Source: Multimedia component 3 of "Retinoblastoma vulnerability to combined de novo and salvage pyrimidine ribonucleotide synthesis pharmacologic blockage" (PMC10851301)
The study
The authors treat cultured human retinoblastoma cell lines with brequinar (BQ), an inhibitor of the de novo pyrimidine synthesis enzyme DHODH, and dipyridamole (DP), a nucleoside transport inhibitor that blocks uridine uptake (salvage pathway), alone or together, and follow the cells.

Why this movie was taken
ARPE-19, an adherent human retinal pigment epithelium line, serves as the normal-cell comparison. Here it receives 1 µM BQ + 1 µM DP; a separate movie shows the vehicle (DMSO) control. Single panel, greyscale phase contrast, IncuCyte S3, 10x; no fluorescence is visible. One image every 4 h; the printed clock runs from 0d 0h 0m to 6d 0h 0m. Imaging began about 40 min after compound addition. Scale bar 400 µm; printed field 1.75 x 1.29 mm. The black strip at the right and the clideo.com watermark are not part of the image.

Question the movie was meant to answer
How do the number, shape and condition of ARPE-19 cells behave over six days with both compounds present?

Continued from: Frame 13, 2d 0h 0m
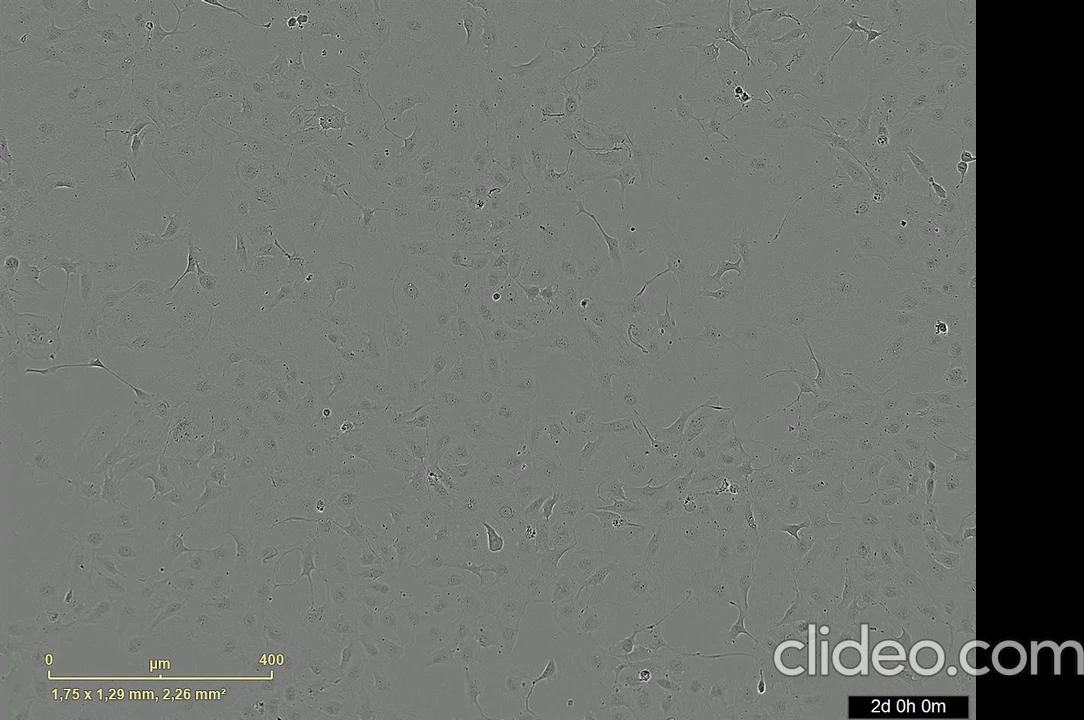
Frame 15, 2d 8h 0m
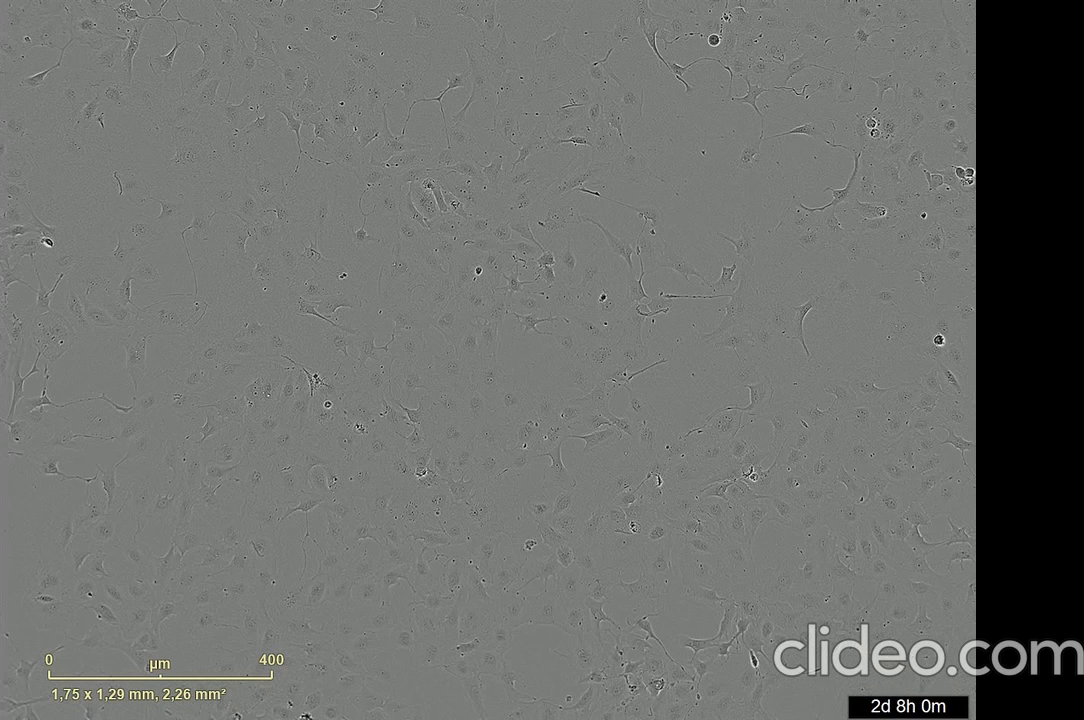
ARPE-19 cells stop increasing between 48 and 56 h: their number reaches about 75% above the start at 52 h and is no higher at 56 h, although bare substrate remains. The vehicle culture is still adding cells, so crowding cannot explain the stall; nucleotide pools diluted over the preceding growth, with both supply routes restricted, probably can. More cells bordering the upper-right gap now extend long thin arms or curved spindles. Their bodies remain smooth and keep changing position, so this looks more like migration or partial retraction into free space than death, though dipyridamole-raised cAMP could contribute.

Losses remain local. The bright, contracted cell of 48 h in the lower centre is gone by 52 h, having probably detached. Several fragment clusters, including those left and right of that site, stay near their places for the full eight hours, so some remains are cleared slowly.

A large rounded cell at the upper edge of the gap could be mitotic or detaching, and two bright-edged oval cells lying side by side in the upper centre are possible daughters. Neither shows completed division. Many spread cells still have clear nuclei with dark, nucleolus-like dots, consistent with survivors maintaining themselves on limited pyrimidines.

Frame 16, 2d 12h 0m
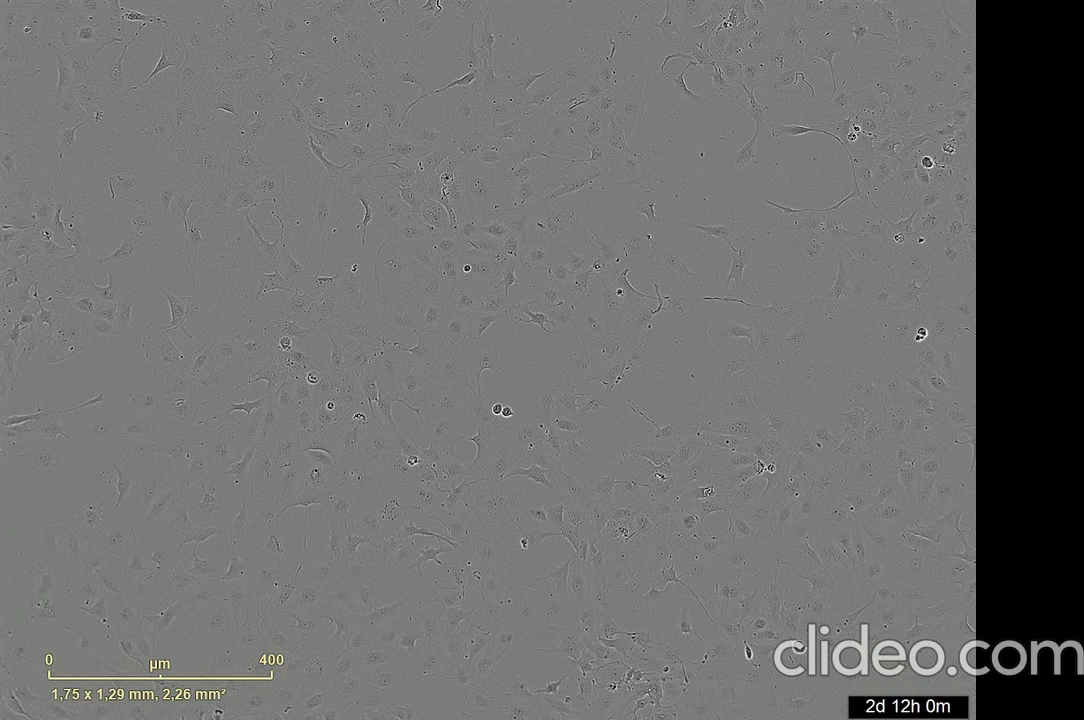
At 60 h, ARPE-19 cells give one of the stronger hints of division so far, within the same slow turnover. Just below the centre, two equally sized, round, refractile cells sit in contact where only flat cells lay at 56 h, as expected just after cytokinesis. Two detached dying cells could look similar, and only respreading would settle it. If real, some cells still find enough dNTPs to finish S phase.

The earlier candidates fare worse: the large rounded cell at the edge of the gap is gone without a clear daughter pair, and a broad granular cell with debris beside it now lies near the two ovals. The round body at the right has become lobed, probably dying, and fragments have spread in the lower part of the field.

Around the upper-right gap, cells stretch into long, arcing processes, while the short spindle inside it is no longer there, perhaps flattened nearby. Adhesion and motility thus persist, but the gap remains largely unfilled.

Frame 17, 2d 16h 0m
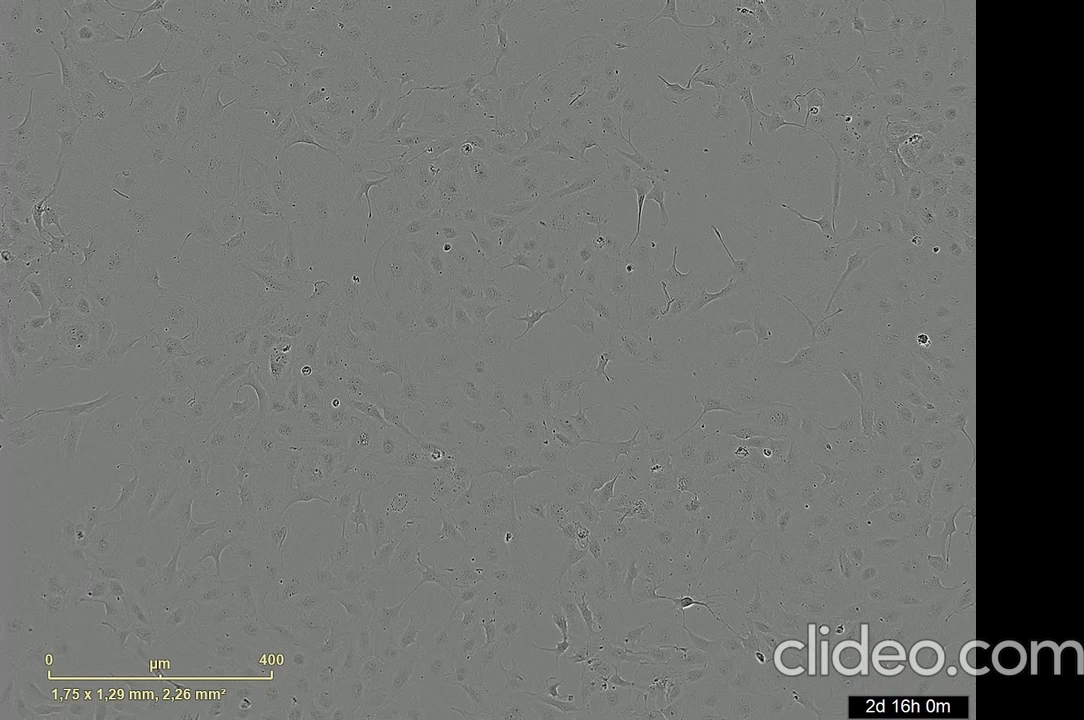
ARPE-19 cells keep redistributing into free space at 64 h without obviously becoming more numerous. In the smaller gap right of centre, several spindle and broad-fronted cells now occupy substrate that was nearly bare at 60 h. This colonization is better explained by migration than by new births. At the large upper-right gap, cells again stretch along the border, but most of it stays open.

The round pair below the centre is gone, and I cannot identify two daughters among the flat cells there. It may have respread or detached, so my "stronger hint" of division stays unconfirmed.

In the lower right, a cell has contracted into a compact body with branching arms and many fine radiating threads, probably retraction fibres still anchored to the plastic. That suggests cytoskeletal retraction, perhaps before detachment, although mitotic entry or dipyridamole-raised cAMP could contribute. Nearby fragment clusters persist with shifts in position, and a new one appears left of centre, so death remains scattered.

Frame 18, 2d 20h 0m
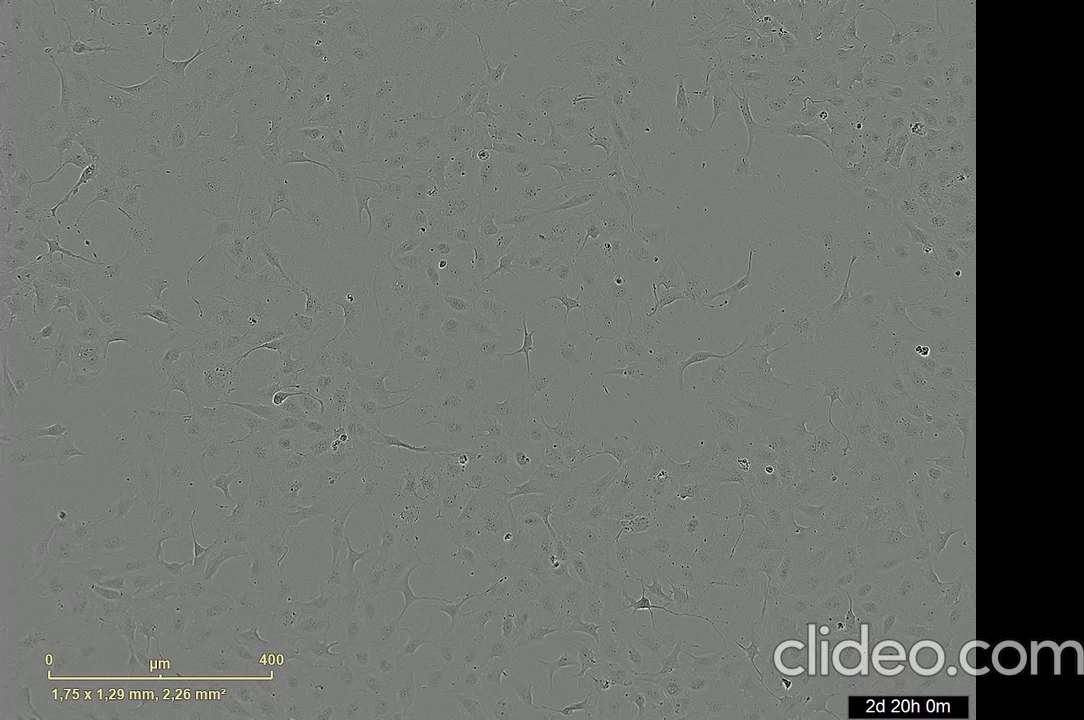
ARPE-19 cells remain mostly flat and attached at 68 h, while a minority pull into narrow, armed shapes and the population shows no clear expansion. The branched cell of the lower right, or a close neighbour, now sits roughly 70 µm to the left and still has long arms. If it is the same cell, it has neither detached nor divided, which weakens both mitotic entry and imminent death. A star-shaped cell near the centre likewise keeps its arms, so this form can last for hours; dipyridamole-raised cAMP remains one possible contributor.

Left of centre, an arched cell appears to have gathered its body into a bright, rounded head on a curved tail, probably retracting before detachment, although mitosis is possible. The fragment cluster nearby has dispersed, and a new clump of refractile bodies may be its drifted remains.

Below this, one flat cell keeps a ring of dark granules around its nucleus, probably lysosomes, lipid droplets or ingested material. The upper-right gap stays open.

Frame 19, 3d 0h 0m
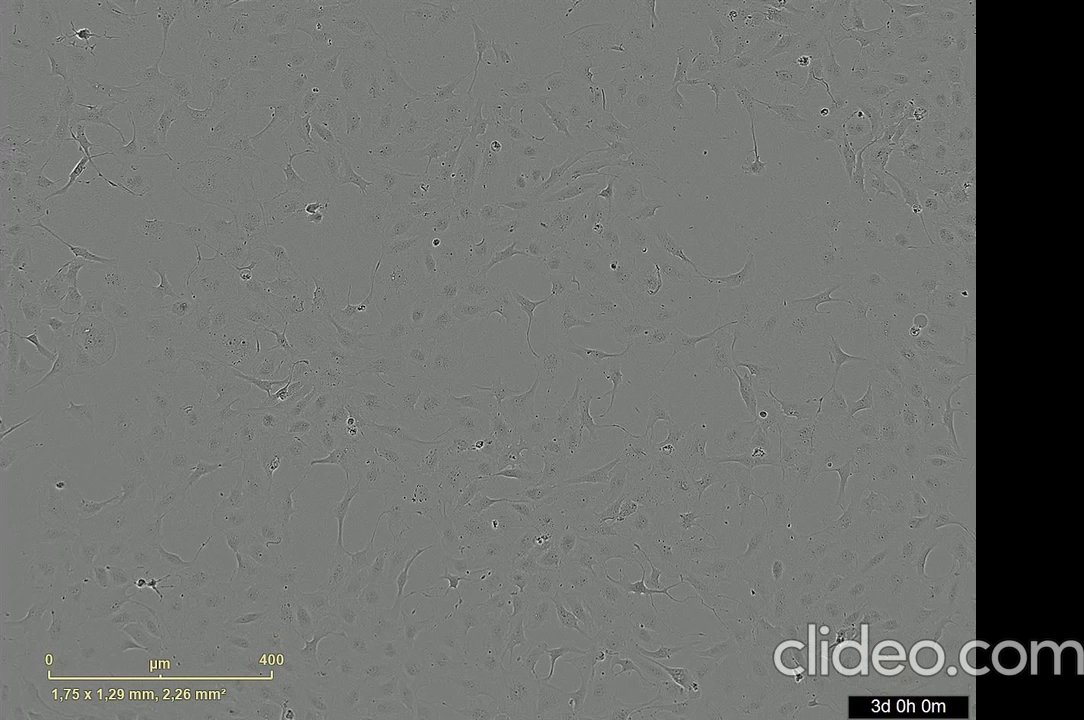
ARPE-19 cells at 72 h remain mostly attached and mobile, with scattered losses and no clear population growth. Near the centre, the star-shaped cell has probably become the nearby cell with a broader front and one long tail, so an armed form can reverse into a polarised, migrating shape. At the top of the large gap, an elongated cell has brought its body and fan-shaped front into open space, leaving a thin tail to the border; one cell migrating does little to fill the gap.

Left of centre, the rounded head on a curved tail is now a lumpy, granular body still carrying an arm, which favours failing retraction over mitosis. At the far right, a persistent refractile cluster gains a clear, balloon-like bleb, perhaps late membrane failure in a dying cell. New contracted bodies appear at the left.

The branched lower-right cell and the ring-granule cell persist; much of the field shifted together, so their small displacements are not migration.

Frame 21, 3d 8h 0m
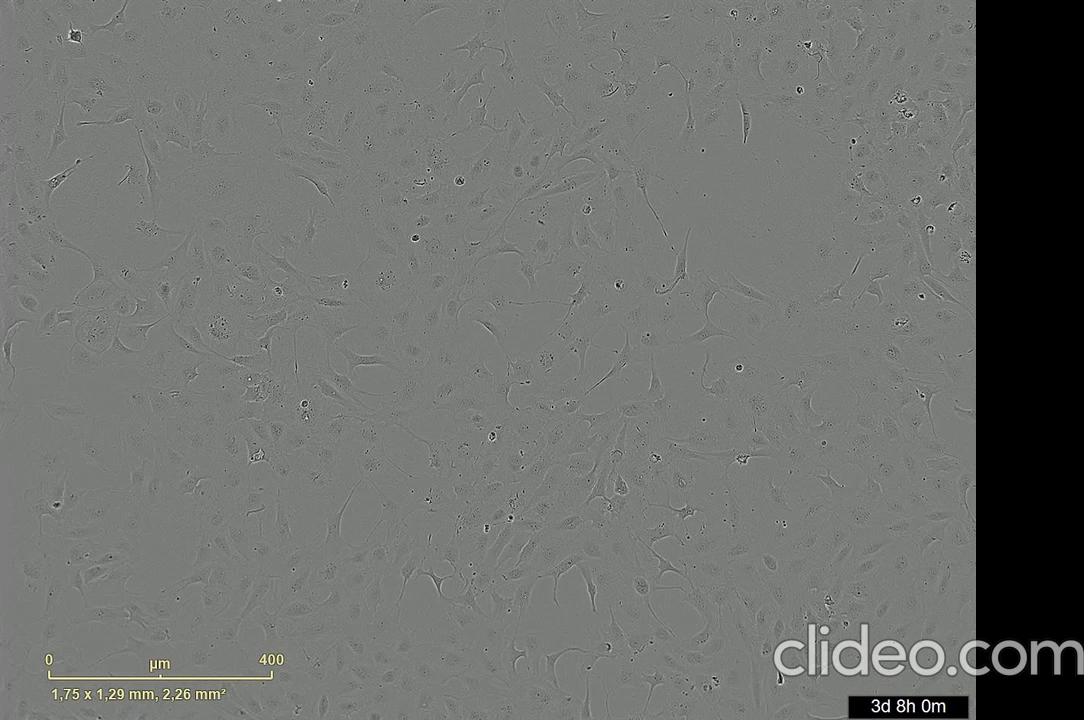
Slow turnover continues in the ARPE-19 population at 80 h, without net change in number, but several survivors are also becoming coarsely granular. Left of centre, a flat cell whose granules were faint at 72 h now has a darker cluster of them around its nucleus; other broad cells look similar, and the ring-granule cell persists. Lysosomes, lipid droplets or ingested debris could all produce this, so drug-induced stress is only one possibility.

The lumpy body on its arm is a compact, crumpled, refractile mass at 76 h, and by 80 h only granular fragments remain near its place, so it probably condensed and then broke up. The contracted body at lower left is gone, which favours detachment. The balloon-like bleb at the far right has disappeared, but fragments remain, consistent with rupture or collapse.

Survivors still move: the cell in the large gap has lost its tail and is now an isolated spindle, and the former star-shaped cell, or a neighbour, trails a long thread. The gap stays open, with no convincing daughter pair, so migration is still not matched by visible proliferation.

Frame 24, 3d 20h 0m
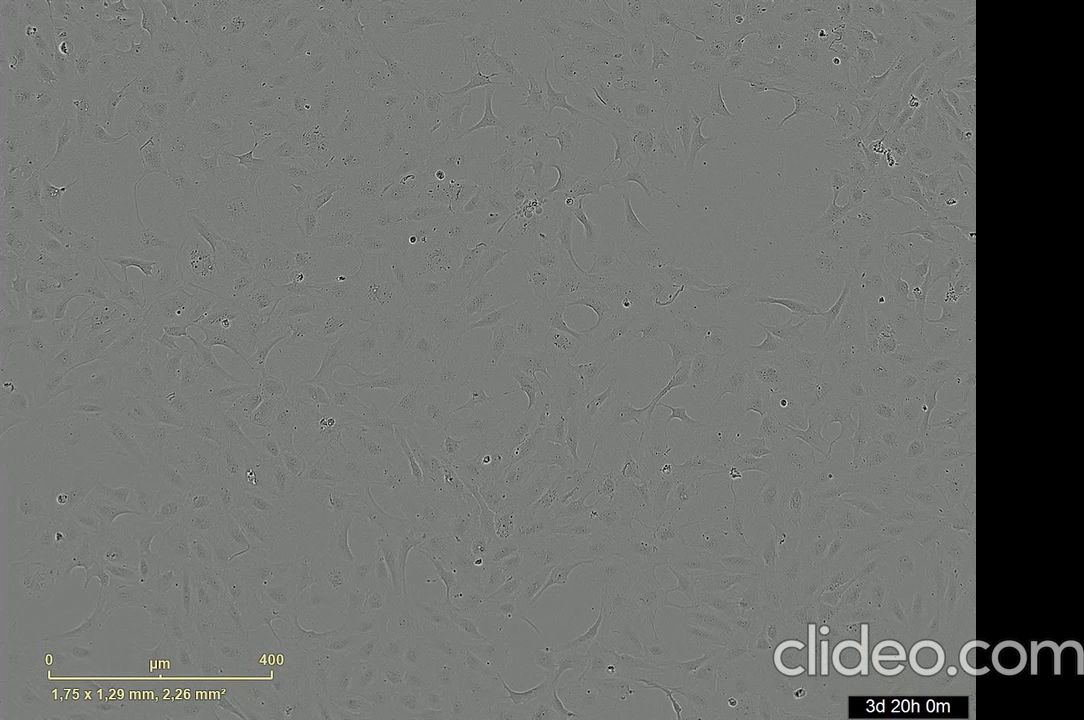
ARPE-19 survivors at 92 h continue to hold the sheet by spreading, while scattered cells break up. The patch of bare substrate at upper left is only beginning to be covered: flat cells and long arms reach into it, but about a third of that area is still bare, and the total number of cells has not risen. I see no convincing daughter pairs. The large upper-right gap stays mostly open, and the isolated spindle inside it is gone by 84 h, either detached or flattened beyond recognition.

Coarse granularity is not a passing state: one broad cell left of centre keeps its granules for all twelve hours without dividing or rounding, and similar cells lie around it. This fits stable storage, perhaps lysosomal or lipid, better than imminent death.

In the upper centre, a cluster of round blebs and fragments appears only at 92 h, close to where condensed spindle cells lay at 88 h, probably a late apoptotic breakup. Beside the gap, the cell that lay along a curved, beaded strand has moved off or flattened. The strand itself is old: a strand of the same length, about 70 µm, has lain near there since 8 h, so it is probably adherent debris or a shed tail that cells crawl over, not a fresh degeneration.

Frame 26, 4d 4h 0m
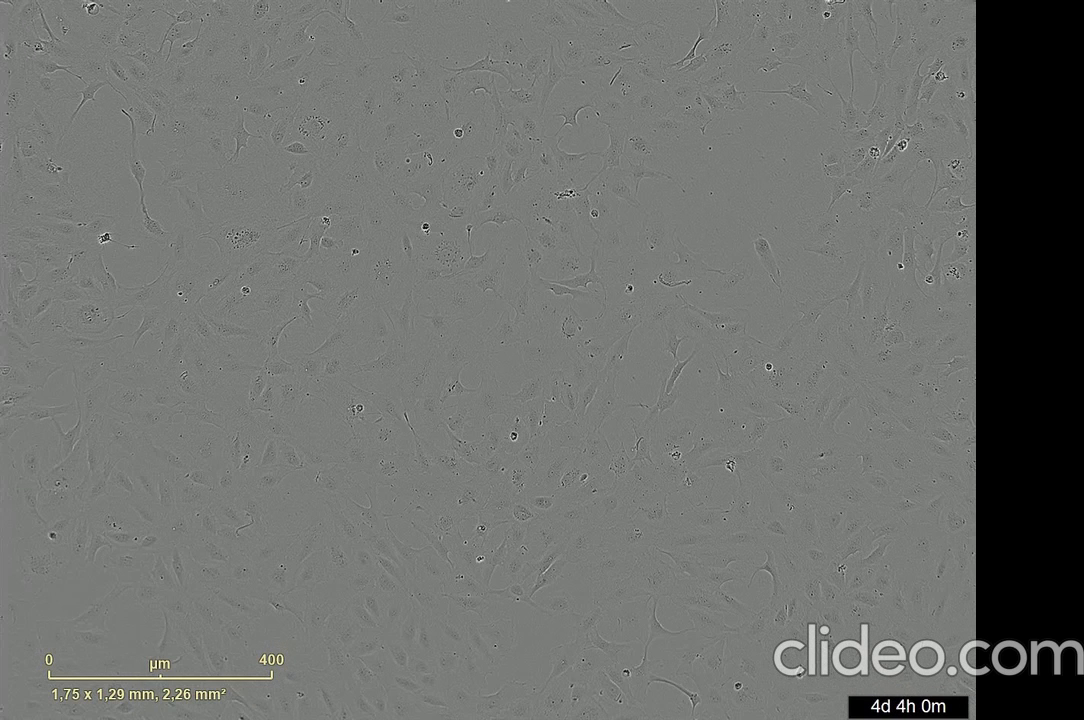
ARPE-19 cells keep up slow turnover at 100 h: most stay flat and attached, single cells die, and the large upper-right gap remains open. At the left, one loss can be followed in stages. An armed cell at 92 h becomes a narrow, dense body with a long tail at 96 h, then a crumpled, refractile lump with a thin thread at 100 h, suggesting retraction and condensation before breakup. The upper-central bleb cluster has collapsed into a short row of dark beads, supporting the earlier reading of late apoptosis.

Survivors still reshape. A spindle has entered the gap's lower edge and become shorter and broader, while cells at upper left are drawn into a long, thin chain. Several granular cells survive another eight hours, one with coarser-looking granules, which favours stable storage over imminent death. Two oval, bright-edged cells in the lower centre may be daughters, but no mitosis is visible. Maintenance thus continues, with little sign of net proliferation.

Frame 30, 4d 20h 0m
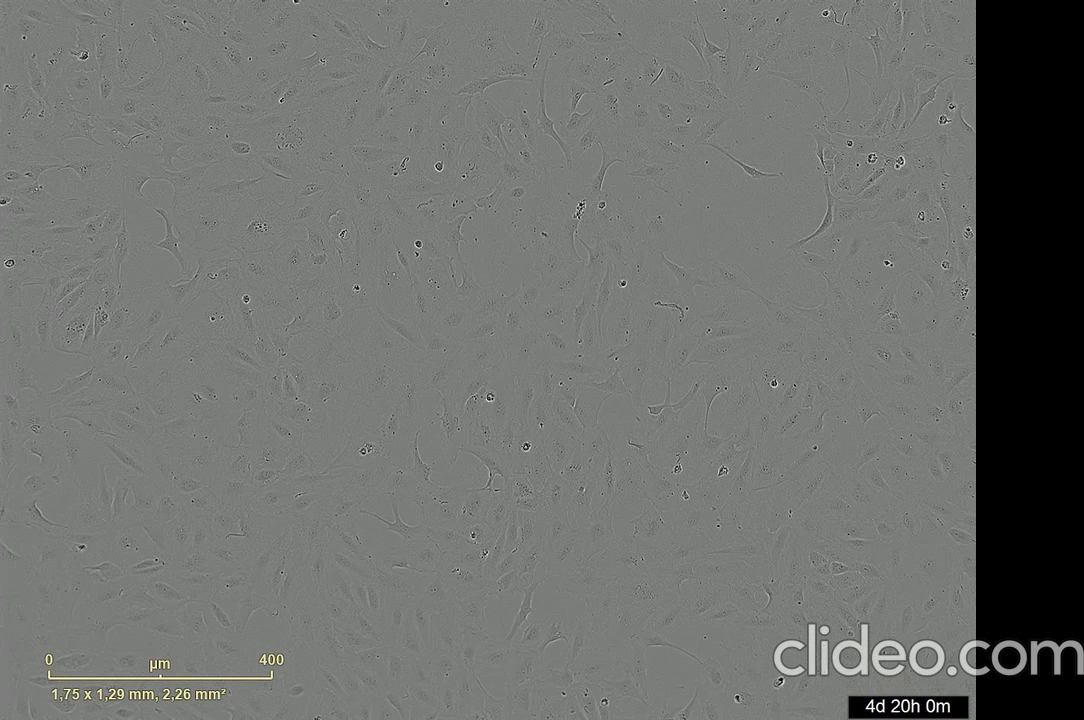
ARPE-19 cells at 116 h still extend coverage by moving and spreading: the bare patch at upper left has mostly closed since 100 h, although the number of cells has hardly changed. At the left, the crumpled lump offers a hint of how remains may be cleared. By 104 h it appears as a compact, granular, refractile body, so it did not scatter as I expected. A similar body then lies progressively closer to the broad granular cell below, with spindle cells around it; at 116 h an elongated cell full of dark granules occupies that place. RPE cells engulf debris in other settings, so a neighbour may have ingested the remains, although a corpse settling on top could look similar. Two older granular cells also survive the interval, one with a tighter cluster.

The upper-left chain has come apart, and an armed cell now lies within a small space bordered by curved edges. A spindle enters the large gap by 108 h but remains near its border, and that gap stays open. The old beaded strand persists, and I find no convincing division, so maintenance continues without expansion.

